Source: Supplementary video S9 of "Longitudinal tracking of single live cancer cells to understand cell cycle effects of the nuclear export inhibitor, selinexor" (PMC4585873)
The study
The authors follow single human HT1080 fibrosarcoma cells carrying fluorescent cell cycle indicators (FUCCI) by long time-lapse microscopy, to relate cell cycle stage to each cell's response to selinexor and to well-known cell cycle drugs.

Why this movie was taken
It is one of the comparison recordings with standard drugs. The cells are in 100 nM Taxol (paclitaxel), a microtubule stabiliser. Red is mKO2-hCdt1(30/120), which normally builds up in G1 and is degraded at the onset of S phase; green is mAG-hGeminin(1/110), which normally builds up from S phase and is degraded at anaphase. Both together look yellow. Fluorescence is overlaid on phase-contrast in a single panel. The tracked cell is in the centre and is in S/G2 phase (green) at the start. Frames are 5 min apart; the printed clock gives hours after Taxol, from 19 h to 29 h. No scale is given.

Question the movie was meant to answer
How do the shape, FUCCI colours and fate of a single cell change over time in Taxol?

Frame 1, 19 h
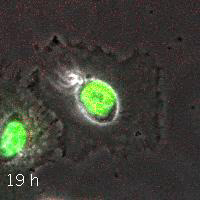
The two HT1080 fibrosarcoma cells in view are still in interphase and have passed the start of S phase, since geminin reporter fills their nuclei while Cdt1 reporter is scarcely detectable. FUCCI reads out two ubiquitin ligases: SCF-Skp2 removes the Cdt1 fragment during S and G2, and APC/C removes the geminin fragment from late mitosis through G1. Normally, the cell would round up, build a spindle, satisfy the spindle checkpoint and lose geminin at anaphase.

Paclitaxel binds β-tubulin along the microtubule and damps its growth and shrinkage. Replication can continue, but in mitosis the checkpoint tends to hold APC/C-Cdc20 off. The test is whether this cell then divides, dies, or slips out undivided, and when geminin falls.

For now, the tracked cell remains attached and broadly spread, with a thin, ruffled-edged sheet around a thicker central body. Its geminin signal is confined to a smooth, single oval nucleus with darker patches, probably nucleoli, which argues that the envelope is intact and mitosis has not begun. The tuft of refractile strands beside the nucleus could be a process standing up out of focus above the sheet, or folded cytoplasm; microtubules are unlabelled, so drug-induced bundling cannot be judged. The preceding 19 h in drug are not shown, so whether this cell has already met a mitosis in Taxol is unknown.

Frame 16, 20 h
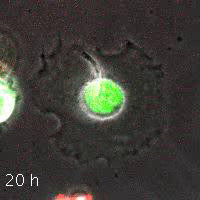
The neighbouring cell has entered mitosis while the tracked cell remains in interphase. Within about 15 minutes the neighbour's geminin reporter lost its sharp nuclear border and spread into the cytoplasm, as expected when Cdk1-cyclin B drives nuclear envelope breakdown. By about 30 minutes its thin sheet had withdrawn and the body had become round and highly refractile. It is still rounded and geminin-positive at 20 h, so APC/C has evidently not cleared the reporter. That fits checkpoint arrest, but is too brief to distinguish it from a normal mitosis.

The tracked cell keeps geminin inside a smooth nucleus, now rounder, with no clear Cdt1 signal. Its sheet remains attached and creeps into the notch left by the neighbour, showing that actin-driven protrusion still works in Taxol. The tuft beside its nucleus closes briefly into a ring, then tips over within 5 minutes into a single rod with a sharp, dark tip that reaches past the sheet's edge and afterwards looks steadily shorter. A free-standing process seen first end-on and then leaning would look like this, so folded cytoplasm or a membrane ridge is unlikely. A Cdt1-positive cell has come into view below; its history is unknown.

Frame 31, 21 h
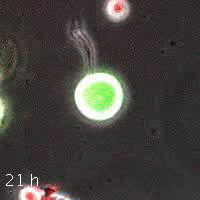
The tracked cell has now entered mitosis, about an hour after its neighbour had rounded. Its sheet drew in slightly at first while geminin stayed nuclear; then, within about 15 minutes, the sheet was gone and geminin extended through the contracted body, as expected after nuclear envelope breakdown. Within another 15 minutes the cell was spherical and very refractile. Rounding in mitosis generally reflects adhesion loss, cortical actomyosin tension and osmotic pressure, so Taxol has blocked neither G2 exit nor this remodelling. The phase halo whitens the rim, so the central geminin patch need not be a nucleus. Geminin persists, and no division has occurred.

A frayed stalk now runs from the cell on the side where the rod stood. The rod can be followed through rounding: it shortens to a bright bead, lies across the cell, points end-on as a ring and then tips out sideways. It is therefore probably the same structure, present before the sheet withdrew rather than drawn out by it. Its parallel outlines are what a rod above the focal plane would give.

The neighbour remains geminin-positive, but moves largely out of view, leaving its outcome unknown.

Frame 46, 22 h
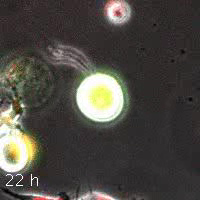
The tracked cell is held in mitosis, and its Cdt1 reporter is now building up without loss of geminin. Over the hour it stays round and undivided while the geminin-only signal turns gradually into a mixed one, too steadily to be flicker. Persisting geminin indicates that APC/C-Cdc20 is still restrained, as expected if Taxol-impaired chromosome attachments keep the checkpoint active. Cdt1 therefore rises here without G1 entry. Probably SCF-Skp2 no longer removes the fragment efficiently in mitosis while synthesis continues, although the saturated overlay prevents comparing amounts.

A rounded cell, probably the earlier neighbour, returns to view beside a ragged cluster. Its signal shifts further toward Cdt1, fitting its longer time in mitosis; whether geminin is being degraded is unclear. The large, dim granular body beside it could be a dying or out-of-focus cell.

The tracked cell's stalk swings repeatedly about its base, so its tip is not firmly anchored; this favours a flexible remnant or process over an attached fibre.

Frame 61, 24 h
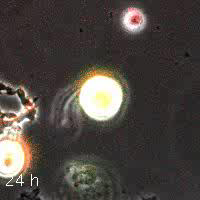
The tracked cell is still arrested in mitosis, now about three hours after rounding, with no furrow, no respreading and no blebbing. Its geminin reporter persists while the combined signal shifts further toward Cdt1, so anaphase-type geminin destruction has not occurred. This strengthens the case for checkpoint arrest over a normal, brief mitosis. The continuing shift probably reflects Cdt1 synthesis outpacing removal, but slow geminin loss could contribute. The one-sided Cdt1 fringe may come from slight movement between exposures, so it does not show localisation.

The rounded neighbour also remains undivided and moves further toward Cdt1. It swings on its tether to the ragged cluster, which displaces its fluorescence from its body at times; its intermittent pallor is therefore not reporter loss.

The granular body drifts from the cluster to below the tracked cell without spreading, favouring a detached, probably dead cell. The tracked cell's stalk swings downward through a wide arc while staying attached at its base, further supporting a free-ended remnant or process.

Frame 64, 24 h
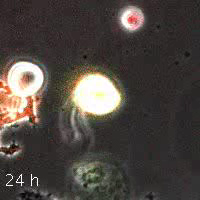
The tracked cell is still in mitosis, but its cortex has just lost its even, spherical shape for the first time since it rounded. It held round for about 10 minutes, then within the last 5 became oval with a blunt point opposite the stalk. Cortical tension has probably become uneven, as in an early bleb, the start of mitotic exit or a pre-death contraction. A single frame cannot separate these from a brief wobble. The cell has no furrow, and geminin persists alongside Cdt1, so nothing yet indicates anaphase or completed slippage.

The neighbour remains round and undivided, swinging on its tether from below the ragged cluster to above it. It moves between exposures, so its fluorescence once appears clear of its bright phase body. There it is a mixed signal weighted toward Cdt1, showing that some geminin remains after roughly four hours of rounding. The later pallor of its body is again displacement. The tracked cell's stalk keeps swinging freely.

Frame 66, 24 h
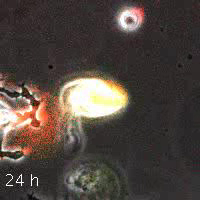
The tracked cell is now actively changing shape, so the earlier distortion was not a brief wobble. Over 10 minutes it lengthens step by step into a teardrop, tapering opposite the stalk, while a thin, paler rim bounded by a distinct edge separates from the bright body on the stalk side. The uniform cortical tension of mitotic rounding has evidently given way to an uneven cortex. The rim could be a broad bleb, where membrane lifts off actomyosin, or the first sheet of respreading; its smooth, swollen outline slightly favours a bleb.

Geminin persists with Cdt1 through the body, and there is no furrow or paired daughter mass. The elongation is therefore not recognisable anaphase, and early slippage or pre-death contraction both remain possible. The Cdt1-weighted edge at the tapered end may be movement between exposures.

The neighbour swings back into the ragged cluster and is no longer clearly outlined. The diffuse, mainly Cdt1 haze beside it is probably its displaced, out-of-focus signal, so it does not establish leakage or lysis.

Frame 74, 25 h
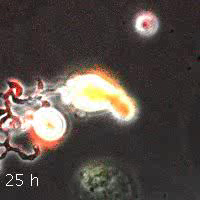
The tracked cell no longer holds its spherical mitotic form, polarising over roughly 40 minutes into a bulky body with a narrow, bent lobe opposite the cluster. The pale rim bulges, shifts position and then disappears, favouring a transient bleb over steady respreading. Uneven actomyosin contraction, probably with falling Cdk1 activity, would fit early mitotic slippage, but geminin clearly remains and no separate daughters are visible. A disturbed attempt at cleavage or pre-death contraction is still possible.

The lobe looks Cdt1-weighted beside an evenly mixed body, but mainly because the overlay saturates over the body. The unsaturated glow around the body leans toward Cdt1 at least as much, and in one exposure where the Cdt1 channel is missing, geminin fills the lobe brightly. The lobe is therefore not short of geminin. The whole cell has shifted: Cdt1 signal now exceeds geminin about 1.7-fold on the display, having been about equal an hour and a half earlier.

The stalk swings from beneath the cell to its far side and then over toward the cluster, where it shows briefly as one sharp, dark rod. The slender lines then reaching the cluster are probably this stalk.

The neighbour swings back out round, intact and still carrying a mixed signal, so its earlier haze was not lysis. More than five hours after rounding, it remains undivided.

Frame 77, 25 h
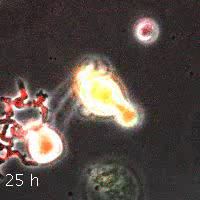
The tracked cell is dividing its cortex into distinct domains without yet dividing itself. Over about 15 minutes the lobe swells into a blunt knob behind a narrower neck, while the opposite end turns lumpy and puts out a pale, granular fringe. Local actomyosin contraction probably squeezes cytoplasm into the lobe while weak cortex blebs elsewhere. That would fit disturbed mitotic exit, including a lopsided attempt at cleavage, but early death contractions remain possible. Signal runs unbroken through the neck, so no separation has occurred. Geminin persists in the body, showing no wholesale anaphase-type destruction. The knob's Cdt1-weighted signal matches the unsaturated glow around the body, so it reports the whole cell rather than a local difference.

The slender strands swing through a wide arc from the cell's side, as expected of its flexible stalk.

The neighbour is undivided and becomes slightly pear-shaped. Its centre turns from mixed to Cdt1-weighted and stays so over the last three frames, so its geminin has probably begun to fall; better alignment of the fluorescence with the body may exaggerate the step.

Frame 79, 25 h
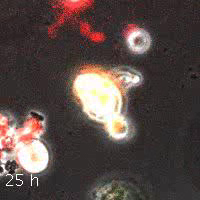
The tracked cell is pinching its lobe into a nearly spherical knob, while the larger body loses its lumpy, granular fringe and becomes a smooth oval. Over about 10 minutes the neck shortens and sharpens, so local actomyosin contraction is probably tightening there as tension evens out over the body. This favours a lopsided cleavage attempt during disturbed mitotic exit, though a large bleb with a constricted base would look similar. The smoother body weakens, but does not exclude, the case for death contractions. The neck still appears continuous, so abscission is not shown.

When the knob moves between exposures, its fluorescence falls outside the bright halo and is mixed, so it contains geminin as well as Cdt1. Neither compartment shows abrupt anaphase-type clearance, although Cdt1 signal now exceeds geminin about twofold wherever the overlay is not saturated.

The frayed strands swing over to the opposite flank, where a looped, bright-tipped projection then appears, probably the stalk seen nearly end-on. The neighbour rounds up again, still undivided and weighted toward Cdt1.

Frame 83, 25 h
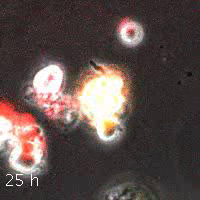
The tracked cell has failed to finish separating its knob, which now settles back against the body. For about 10 minutes the narrow neck holds while the body rounds up and pushes out a bulge on its flank. The knob then draws in, its base broadens and the body turns lumpy. Local contraction has probably relaxed or been overcome by pressure and blebbing elsewhere, so I should soften my preference for lopsided cleavage: a reversible, constricted bleb now fits as well. Geminin persists alongside Cdt1, so disturbed mitotic exit and early death contractions both remain open.

The neighbour is the first to lose its geminin almost completely. The change completes a decline that began about half an hour earlier, leaving its centre with Cdt1 alone before it loses its even, bright roundness without a visible furrow. A drop this gradual, coming six hours after rounding and with no division, is not anaphase. Slow APC/C activity during slippage would fit, as would failing synthesis in a dying cell; overlap with the cluster's Cdt1 signal limits confidence.

A separate Cdt1-positive cluster carrying a rounded, refractile cell drifts in alongside the tracked cell, apparently touching it. It could be pushing the body, but blebbing began before contact.

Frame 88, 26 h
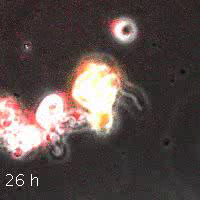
The tracked cell remains undivided and mechanically unsettled, with no return to either a mitotic sphere or a spread interphase shape. Over about 25 minutes its knob is not cut off; the base broadens until the knob is a blunt lobe continuous with the body. This strengthens the case for a failed constriction or reversible bleb. The body smooths, then briefly pushes a blunt point toward the adjoining cluster, which is gone by the end, as expected if cortical tension keeps shifting.

Geminin remains in body and lobe roughly five hours after rounding, so APC/C has not cleared the reporter. Its share keeps shrinking, however: Cdt1 signal is now about 2.6 times geminin where the overlay is unsaturated. The cell has therefore not completed slippage into a G1-like state, but slow geminin loss alongside Cdt1 synthesis is likely.

The frayed stalk reappears on the flank away from the cluster, so the pale rim there just before may have been its curled base as easily as a bleb.

Cdt1-dominated clusters gather alongside, still loosely attached and pivoting. The original neighbour can be followed into them at first, folded and carrying Cdt1 alone, which supports its loss of geminin; after that its outline merges with the rest.

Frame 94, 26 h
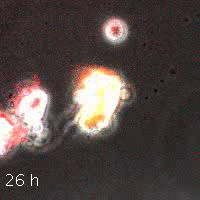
The tracked cell is now blebbing over much of its surface while still failing to divide. Within about 10 minutes small rounded bulges appear on its crown and flank; these smooth away, then a new lumpy fringe forms and gives way to a bulge on the opposite flank. Such turnover implies that membrane repeatedly lifts from the cortex and that actomyosin can still pull it back. The lobe briefly stands out as a knob, then broadens into the body, further favouring reversible constriction over completed cleavage.

Geminin persists at a reduced share beside Cdt1, with no respreading. Retraction and blebbing before division are the usual signs by which death in mitosis is scored, and a paclitaxel-arrested cell can start blebbing after about 5 h (PMC7893169), so death from mitosis now seems the likelier course. In other cells Mcl-1, which restrains apoptosis, is degraded during prolonged arrest (PMC4868679). Here there is no fragmentation or lysis, so disturbed slippage remains possible.

The stalk swings to the opposite side, still flexible. The Cdt1-dominated cluster pulls away, yet blebbing continues, so contact is not needed to sustain it.

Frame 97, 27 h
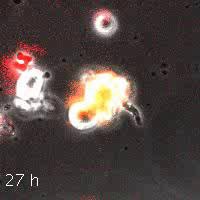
The tracked cell is constricting the base of its lobe again, so this site seems to relax and tighten repeatedly rather than progress steadily to separation. Over about 15 minutes the blunt lobe swells into a smooth, refractile knob, while bulges elsewhere come and go. Its recurrence at one place suggests a persistent contractile band, probably actomyosin squeezing cytoplasm to and fro; ordinary blebs would be more scattered. Cells with unbalanced cortical contractility are known to oscillate this way. Disturbed mitotic exit remains possible alongside early death.

Geminin persists in the body and mixed signal runs through the neck, so neither full geminin clearance nor abscission has occurred. The knob's centre is Cdt1-weighted to the same degree as the rest of the unsaturated signal, so it marks the state of the whole cell.

The stalk swings to the far flank and ends as a single, sharply outlined rod, so its earlier "fraying" was probably a defocus pattern from lying above the focal plane, perhaps with some movement.

In the adjacent cluster, the refractile cell's centre loses its Cdt1 tint as strong signal appears beside it; displacement between exposures could explain this, so reporter loss is not established.

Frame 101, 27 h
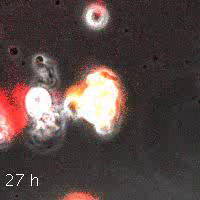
The tracked cell's contractile instability has spread from the lobe to the whole body. Within 5 minutes the smooth, refractile knob collapses into a much smaller lobe while lumpy bulges appear around the body, so cytoplasm was probably driven back through an open neck. That is strong evidence against completed cleavage. Over the next 15 minutes the body becomes angular, with a blunt point opposite its crown, suggesting patchy actomyosin contraction and cortical weakness rather than one band. This tilts me a little further toward death from mitosis, but geminin persists with Cdt1 and the cell neither fragments nor lyses, so disturbed slippage is not excluded.

A short phase-dark projection appears at the lobe tip while the stalk is still visible on the other flank, so it is a separate process; it soon looks paler and bleb-like. The stalk then folds against the body and is lost from view.

The adjoining cluster swings back to the lobe. Its refractile cell's Cdt1 tint comes and goes as nearby signal shifts sides, supporting displacement between exposures rather than reporter loss.

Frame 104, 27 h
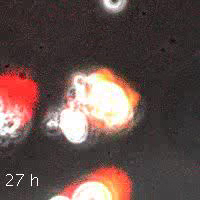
The tracked cell's cortex evens out again, so its whole-body contraction was another reversible swing rather than the start of collapse. Over about 15 minutes the blunt point opposite its crown is drawn in and the body becomes a smooth oval, while the lobe rounds briefly into a small, refractile knob. Actomyosin tension has probably redistributed, which requires a cortex that is still contractile and a largely intact membrane. This argues against lysis, but not against early apoptosis.

By the end, small vesicle-like bulges occupy the lobe's side. They could be the lobe breaking into blebs or debris from the adjoining cluster, whose refractile cell now touches the body, so I would not call this fragmentation. Mixed signal persists, with no furrow or geminin clearance. The signal's angular edge lies outside the oval body, as expected if the cell moved between exposures.

The stalk swings out above the cell, then disappears again. A small Cdt1-positive body appears beside the cluster, probably a dying-cell fragment. A rounded cell carrying both reporters approaches from below, its history unknown.

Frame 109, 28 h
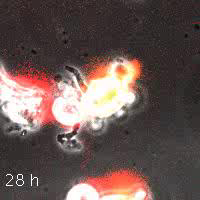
The tracked cell enters its most violent contraction so far, then partly recovers, still without dividing. Within 5 minutes the smooth oval becomes star-shaped, with one lobe at the crown and another on the flank away from the adjoining cluster. The flank lobe sharpens to a point, then withdraws within about 5 minutes, leaving a pale bleb. The crown lobe persists as a knob, and small clear blebs line the underside by the end.

Several cortical regions are probably contracting and yielding at once. Lobes arising away from the cluster weaken my idea of one persistent contractile band, unless the cell rotated. This shifts me further toward death from mitosis, but the cell still reshapes itself and has not fragmented. Geminin remains in both body and knob, outweighed about threefold by Cdt1 wherever the overlay is not saturated.

Two beaded, phase-dark processes now flank the contact with the refractile cell simultaneously, so some apparent side-to-side swings of one stalk may have been two structures. Below, the incoming cell proves to be one of a rounded pair, whose relationship is unknown.

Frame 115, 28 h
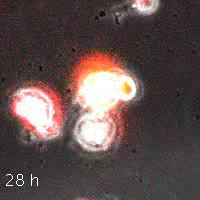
The tracked cell quiets again after a further burst of blebbing, still undivided. Its knob persists for about 30 minutes while the body turns lumpy, and a second rounded knob and a small flank bleb appear together. Within 10 minutes these are drawn back, leaving a smooth oval with one knob. Actomyosin is therefore probably still able to retract membrane, and the separate knobs further weaken my single-band idea. Mixed signal in the knob shows that geminin is still present, without fragmentation or lysis. Its share is shrinking, however: the glow displaced beside the body, which escapes the saturated halo, is now strongly Cdt1-weighted, with Cdt1 at least 3.5 times geminin. Geminin is probably being lost slowly, as in leaky APC/C activity or failing synthesis, rather than in an anaphase-like drop.

The Cdt1-positive cell alongside folds, then compacts abruptly into a bean-shaped body as it separates from the refractile cell. Tension release after losing that link would fit, as would rotation or dying retraction. The refractile cell stays attached to the tracked cell but now shows a distinct outer rim around a bright centre, perhaps from swelling, a surface change or a focus shift. The beaded process swings beneath it before disappearing, leaving its owner uncertain.

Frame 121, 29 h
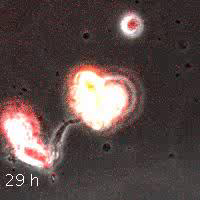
The tracked cell ends this interval undivided about eight hours after rounding, with only a small remainder of geminin beside Cdt1. Its unsaturated signal is now five- to sevenfold weighted toward Cdt1, and only small mixed patches still show geminin plainly. The loss has been gradual, without division or respreading, so it resembles neither anaphase nor a completed G1-like slippage. Death from mitosis is the likelier course, without fragmentation or lysis yet.

Within about 5 minutes its knob is lost from the outline. The later elongated, rounded and finally heart-shaped profiles probably belong to two bodies pressed together: the refractile cell below disappears as a pale, double rim like its own appears at one end, and the remaining geminin lies mainly in the other half. The notch is therefore probably the boundary between two cells and not a cleavage furrow. A small bleb appearing briefly on the way suggests that contraction continues.

The dark stalk swings from the crown toward the Cdt1-positive cell and bridges to it for about 10 minutes, bending as that cell moves. It is therefore no longer simply free-ended, though contact need not mean adhesion. The Cdt1-positive cell lengthens and reveals a less refractile area, consistent with rotation or partial respreading, which weakens my dying-retraction reading.

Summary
HT1080 cells in Taxol can still enter mitosis, but impaired microtubule dynamics tend to keep the spindle checkpoint active and APC/C-Cdc20 restrained. At 19 h the tracked cell was spread, with geminin reporter in an intact-looking nucleus and little Cdt1 reporter. By about 21 h its sheet had withdrawn, geminin had spread through the body as expected after nuclear envelope breakdown, and the cell had rounded. Cdt1 then built up while geminin persisted, the two reaching equal display strength about two and a half hours after rounding, so the mixed signal did not mark a normal G1/S transition.

The cell stayed round until about 24 h, then its cortex became unstable. A lobe pinched into a knob at 25 h, but later broadened back into the body. From 26 to 29 h, blebs and lobes repeatedly formed and withdrew, probably through uneven actomyosin tension. Meanwhile geminin's share fell gradually, until at 29 h Cdt1 signal outweighed it five- to sevenfold. The cell never divided or respread. Retraction and blebbing before division are commonly scored as death in mitosis (PMC7893169), so it was probably dying from about 24 h.

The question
The movie largely answers this. The cell is spread with geminin alone at 19 h, round with both reporters at 24 h, knobbed at 25 h, irregular at 27 h and mainly Cdt1-positive with residual geminin at 29 h. No completed division, respreading or abrupt geminin clearance is visible. The 25 h knob looks like cleavage alone, but its later merging argues against separation; the heart-shaped outline at 29 h is probably the tracked cell pressed against a refractile neighbour.

The authors' caption reports death after mitotic arrest. These frames show the blebbing but no convincing fragmentation or lysis. In the companion K5I movie, an arrested cell likewise turns mixed, loses its round shape and forms a knob, then fragments about 12 h later, so a long irregular stage can precede disintegration. Chromosomes are unlabelled and the overlay saturates over the body, so the reporter balance can only be read from unsaturated regions.

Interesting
1. Cdt1 reporter rises during apparent mitotic arrest. Cyclin A-dependent kinases mark Cdt1 for SCF-Skp2 (PMC1621056), and cyclin A is degraded rapidly despite an active checkpoint (PMC6120658), so the reporter might escape. Confidence: high for the rise, low for the mechanism. Test: measure unsaturated single channels alongside cyclin A, with stabilised cyclin A or Skp2 depletion.

2. The cortex destabilises about three hours after rounding, and its constrictions reverse. This could mean early caspase-driven contraction, or a slow fall in Cdk1 activity. Confidence: high for reversibility, moderate for death, low for cause. Test: image a Cdk1 sensor, caspase reporter, myosin and chromosomes together, with caspase or ROCK inhibition.

3. Geminin declines slowly, over hours, in the tracked cell and earlier in the neighbour that rounded earlier. Leaky APC/C activity under a weakening checkpoint, or failing synthesis in a dying cell, could explain it. Confidence: high that geminin falls relative to Cdt1, moderate for absolute loss, low for cause. Test: follow unsaturated geminin and cyclin B1 together, with proteasome, APC/C or caspase inhibition.

